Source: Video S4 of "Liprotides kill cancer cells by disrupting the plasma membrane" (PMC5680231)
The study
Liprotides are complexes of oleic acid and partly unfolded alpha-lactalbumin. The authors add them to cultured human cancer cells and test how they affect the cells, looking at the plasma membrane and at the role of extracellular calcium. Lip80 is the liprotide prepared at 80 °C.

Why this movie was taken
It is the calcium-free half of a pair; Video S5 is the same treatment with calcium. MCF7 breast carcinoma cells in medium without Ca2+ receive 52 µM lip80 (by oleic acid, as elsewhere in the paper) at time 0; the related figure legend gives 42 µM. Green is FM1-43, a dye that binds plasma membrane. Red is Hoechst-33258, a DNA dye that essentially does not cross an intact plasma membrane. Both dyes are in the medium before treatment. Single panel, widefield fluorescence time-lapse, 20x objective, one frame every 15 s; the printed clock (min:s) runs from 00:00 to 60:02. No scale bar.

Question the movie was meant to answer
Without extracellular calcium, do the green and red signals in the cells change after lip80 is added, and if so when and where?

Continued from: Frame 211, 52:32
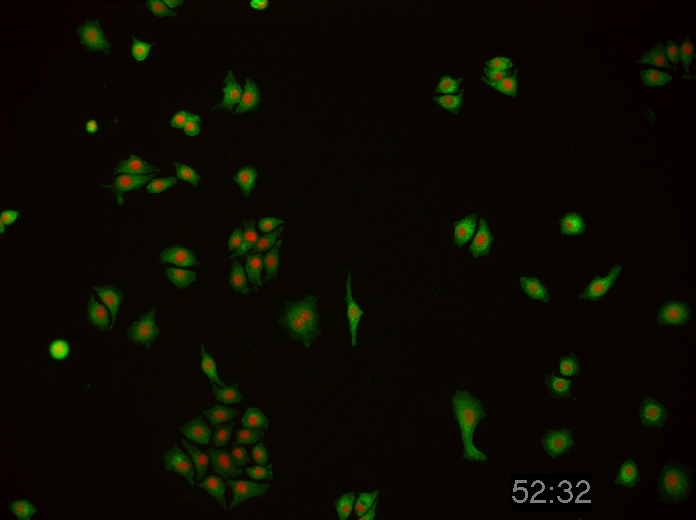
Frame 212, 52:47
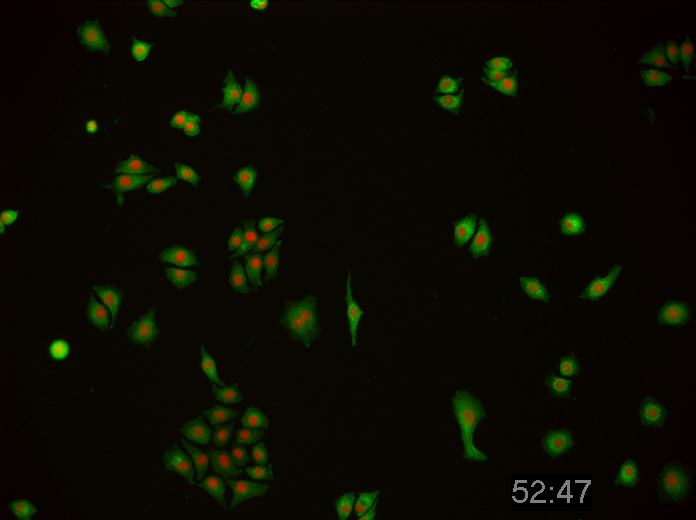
The cells show no new membrane failure in these 15 seconds. The larger colony's innermost cell is no fuller with either dye, and the slight shifts elsewhere are no larger than the usual flicker.

The stable staining does show where FM1-43 has gone. In a cell on the left edge of the larger colony, it marks a bright, streaky patch beside the nucleus, and a cell in the smaller colony has a compact bright spot. Both stay in place across the interval. These are probably clustered internal membranes, such as Golgi or recycling endosomes, which fits dye having entered the cell rather than coating only its surface. Endocytosis before the breach could have loaded them too, and a local fold or thickening is possible at this magnification. That such structures remain distinct suggests lip80 has made the cells leaky without obviously dispersing their internal membranes.

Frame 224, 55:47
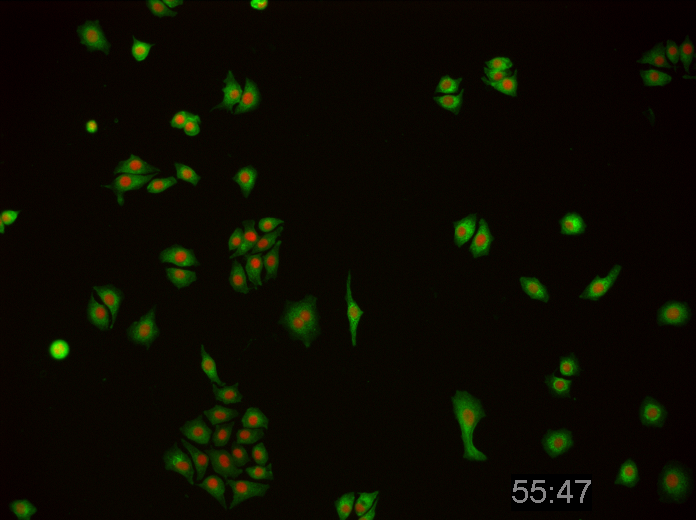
The cells show no new membrane failure in these three minutes, and Hoechst in their nuclei holds its level apart from small shifts shared across the field. FM1-43 still creeps up in nearly all cell bodies, by several percent beyond those shifts, and by more in the larger colony's innermost cell, which failed last and is still catching up. Uptake into internal membranes therefore continues long after DNA binding has levelled off.

The lasting outlines show that adhesion failed selectively. Colony cells and touching pairs remain separated by fixed gaps, yet none has lifted off or drifted. Cadherins need calcium to hold cells together, whereas integrins can grip the substrate with magnesium, so calcium-free medium could loosen cell contacts while sparing attachment, if magnesium is present. Contraction during injury could also have opened the gaps, and a permeabilized cell could stay stuck passively. No gap closes again, as expected if the cells lack the calcium, or the energy, to rebuild contacts.

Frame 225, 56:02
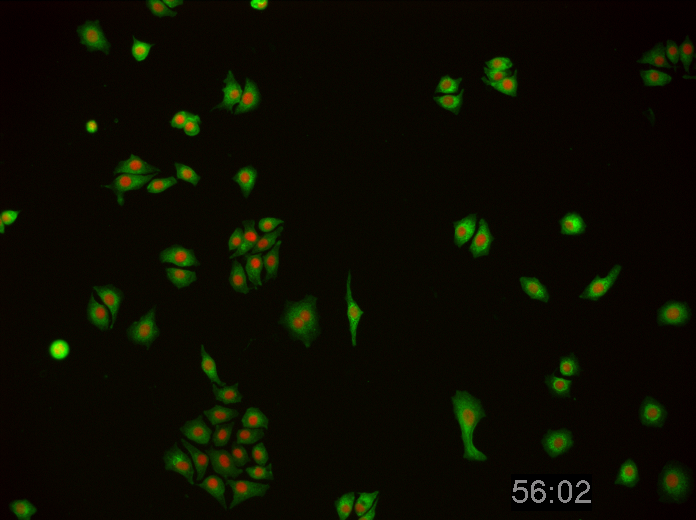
The cells show no new membrane failure in these 15 seconds. Hoechst in the nuclei and FM1-43 in the bodies shift only slightly and across the whole field, including in the larger colony's innermost cell, so nothing here indicates further leakage, dye loss or resealing.

The accumulated staining does support one earlier inference. Pairs of neighbouring cells have dark gaps between them, but the binucleate-looking cell has none: FM1-43 runs continuously around both nuclei and is brighter in a small zone between them. This is probably one cytoplasm, with internal membranes gathered between two nuclei, which would explain why both loaded Hoechst in step. Two cells with an unusually persistent or overlapping contact remain possible.

The rounded cell on the left is much brighter in FM1-43 than its flat neighbours, but its thickness stacks more membrane in the light path, so brightness alone does not show greater damage.

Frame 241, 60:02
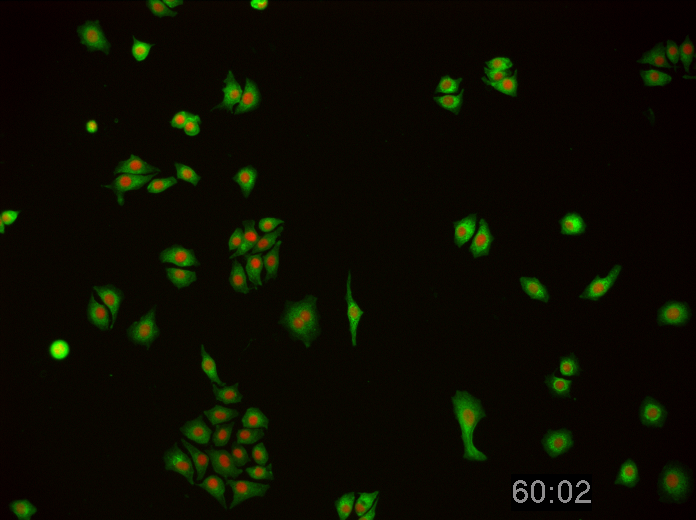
The cells end the hour permeabilized but still taking up FM1-43: over these last four minutes no further membrane visibly fails and Hoechst is nearly level, while FM1-43 gains several percent more than Hoechst in nearly all cell bodies, and most in the larger colony's innermost cell. Outlines and gaps stay fixed.

Without extracellular calcium, then, both signals rise: FM1-43 over whole cells from about two and a half to three minutes, Hoechst as a trace in nuclei from 6 to 7 and plainly by 11 to 12, then larger failures cell by cell, the innermost colony cell beginning its own at about 38 minutes and filling by 45. Hoechst then levels off, but FM1-43 in a typical cell has about doubled since 33 minutes. Calcium influx is therefore probably not needed for lip80 to make membranes leaky, which fits oleic acid acting directly on the bilayer; calcium released from internal stores could still contribute.

Failed calcium-triggered repair may explain why small leaks progressed, but only the calcium-containing pair can test that. Without untreated cells, some effect of calcium-free medium remains possible, and dye entry alone does not prove death.

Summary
Lip80 carries oleic acid, which probably enters the plasma membrane directly and disturbs its packing until it leaks. At 00:00 almost all MCF7 cells appear intact; one compact, already dead cell stains with both dyes. From about 2:30 to 3 min, FM1-43 rises diffusely over the cells. A trace of Hoechst reaches nuclei from about 6–7 min and is plain by 11–12 min. A rounded cell at the upper edge of the field fails first (about 11–13 min), then the spindle-shaped cell (about 12:45–15:00), and others follow one by one, so each membrane seems to have its own threshold. By 24:47 nearly three quarters of nuclei are clearly stained. The smaller colony's lagging cells follow at about 26–29 min, and the larger colony fails roughly from its edge inward, its innermost nucleus filling from about 38 to 45 min. Hoechst then levels off, but FM1-43 keeps rising to 60:02, about doubling in a typical cell after 33 min. Outlines, attachments and smooth nuclei persist, with no visible bursting. This fits leaky but persisting bilayers, although dye levels cannot show whether breaches later closed.

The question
Yes. Without extracellular calcium, both signals rise after lip80. FM1-43 increases over whole cells from about 2:30–3 min and is still rising at 60:02. Hoechst appears in nuclei from about 6–7 min, at first barely, and ultimately in practically every recognizable cell. The movie answers what, when and where clearly: compare 00:00 (almost no staining), 17:02 (a few strongly stained nuclei), 33:32 (most cells stained, colony interior lagging), 46:17 (the interior stained) and 60:02 (Hoechst level, FM1-43 higher still). It answers the cause only partly, because there is no untreated control for calcium-free medium or slow dye loading. In Video S5, with calcium, strong nuclear staining comes later: at about 24:46, some 14% of the nuclei stained by its end pass a brightness that 73% pass here. That fits calcium-dependent protection, but these are single fields whose intensity scales may differ. Dye entry shows permeability, not necessarily death.

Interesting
1. Larger-colony cells fail roughly from the edge inward, the innermost last. Shielding or local depletion of lip80 could explain this, though central cells may be tougher. The order is fairly certain for this colony, apart from one late cell near its upper edge; the cause is uncertain, and the smaller colony shows no clear order. Test with labelled oleic acid, varied density and mixing of the medium.

2. FM1-43 keeps rising for the whole hour, although each nucleus fills with Hoechst within minutes (from 20 to 60 percent of its level in about 0.8–4 min, typically 1.7, and more slowly in cells that fail later). The already dead cell's FM1-43 does not rise with them, so the gain is real. DNA may saturate while internal membranes go on loading, or oleic acid may alter those membranes; both are guesses. The slower late filling could reflect smaller breaches or less dye left in the medium. Test with dye added late, dyes of different sizes and organelle markers.

3. Touching cells separate from about 9–15 min, while their nuclei are still weakly stained, leaving lasting gaps, yet remain attached to the substrate. In Video S5, with calcium, several touching cells keep bright contact lines until at least 33 min. This favours loss of calcium-dependent adhesion such as cadherin over lip80 injury alone, while integrins may hold the substrate, but calcium-free cells without lip80 are not shown. Test with those cells, cadherin imaging and myosin inhibition.

